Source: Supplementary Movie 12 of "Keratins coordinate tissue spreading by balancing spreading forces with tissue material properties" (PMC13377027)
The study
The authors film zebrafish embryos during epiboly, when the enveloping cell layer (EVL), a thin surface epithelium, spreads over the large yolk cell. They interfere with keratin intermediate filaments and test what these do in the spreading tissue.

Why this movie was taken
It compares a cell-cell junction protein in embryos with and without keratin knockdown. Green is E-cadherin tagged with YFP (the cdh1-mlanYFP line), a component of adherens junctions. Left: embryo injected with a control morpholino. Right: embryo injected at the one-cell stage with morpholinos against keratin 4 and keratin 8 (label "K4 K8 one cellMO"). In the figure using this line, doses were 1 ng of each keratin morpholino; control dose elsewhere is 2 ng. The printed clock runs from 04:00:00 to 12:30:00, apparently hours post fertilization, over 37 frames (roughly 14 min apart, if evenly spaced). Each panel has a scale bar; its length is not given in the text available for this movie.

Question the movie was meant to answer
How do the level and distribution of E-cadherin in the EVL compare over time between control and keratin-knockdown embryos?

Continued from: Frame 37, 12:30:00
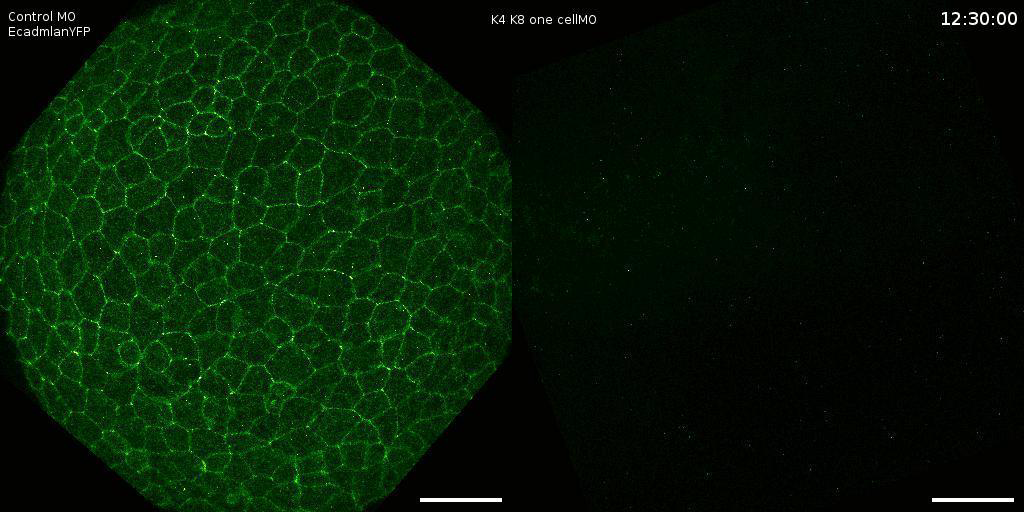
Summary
The EVL is a surface epithelium that spreads over the yolk cell; in other work, force from the yolk side reaches its marginal cells through tight junctions, while adherens junctions and desmosomes carry load within the sheet (PMC13139408). At 04:00 both sheets are continuous, with lobed margins, but the knockdown covers a smaller cap. By 05:39 the control edge has straightened and its marginal cells are flattening. Until about 06:07 much of the movement, especially the control's, is shared with the yolk surface, as if the embryos were turning, and the two sheets gain similar small amounts of new yolk. The control then advances faster while its cell outlines enlarge. It nears the vegetal side by 07:32 and leaves view before 08:43; its junctions stay crisp and punctate to 12:30.

The knockdown margin smooths later and unevenly. From 06:07 to 07:46 it covers about two fifths of the control's distance. It nears the yolk equator around 08:43, largely carried with its yolk surface, and has stopped along most of its width by 11:05, when interior outlines have dissolved into speckle. From 11:19 tissue draws away from the rim, and by 11:33 a separate hole opens inside the sheet. By 12:30 nothing recognisable is left, probably after yolk rupture or embryo death.

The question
The movie answers this partly. Junctional E-cadherin is not obviously lower in the knockdown at 04:00, and outlines weaken by a similar third or more in both embryos by 05:39, with bleaching a likely contributor. They then diverge: control outlines regain contrast until about 08:15 and hold most of it, whereas knockdown outlines stay level to 06:50, then fade almost to the yolk background by 11:05. In distribution, the control loses its bright margin as marginal cells flatten. The knockdown keeps a visible rim, but that rim dims about as much as the interior, so E-cadherin is not selectively kept at the edge. This fits less E-cadherin at junctions after keratin loss. However, one embryo per condition, different stages of spread, curvature and failing health prevent a firm conclusion. Frames from 11:19 cannot inform E-cadherin levels.

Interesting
First, the difference between embryos begins as a gain in the control rather than a loss in the knockdown (about 05:53–08:15), while the control sheet is spreading fastest. Keratins might help junctions strengthen under tension, or the control's flattening might simply turn junctions toward the viewer. Confidence is moderate in the pattern, low in the cause. Optical sections with a membrane marker, normalising E-cadherin to membrane, would separate these.

Second, the knockdown margin smooths substantially by 07:32 without gaining normal speed. Edge shape and advance may therefore depend on different mechanics, such as local tension balance versus sheet extensibility or total pull. Confidence is fairly high in the observation, low in the mechanism. Tracking the margin against yolk landmarks, with laser cuts and actomyosin imaging in the yolk syncytial layer, would test this.

Third, the sheet fails both along its margin and through a separate hole in its interior. Another keratin 4 and 8 morphant in this study's keratin-reporter movie also tore through interior holes and then vanished, later and after spreading further, so interior rupture recurs. A brittle, keratin-poor sheet would fit, but morpholino toxicity is equally plausible; confidence in the cause is low. Repeated embryos, keratin mRNA rescue, mutants, and tight-junction and yolk-leak markers would help.

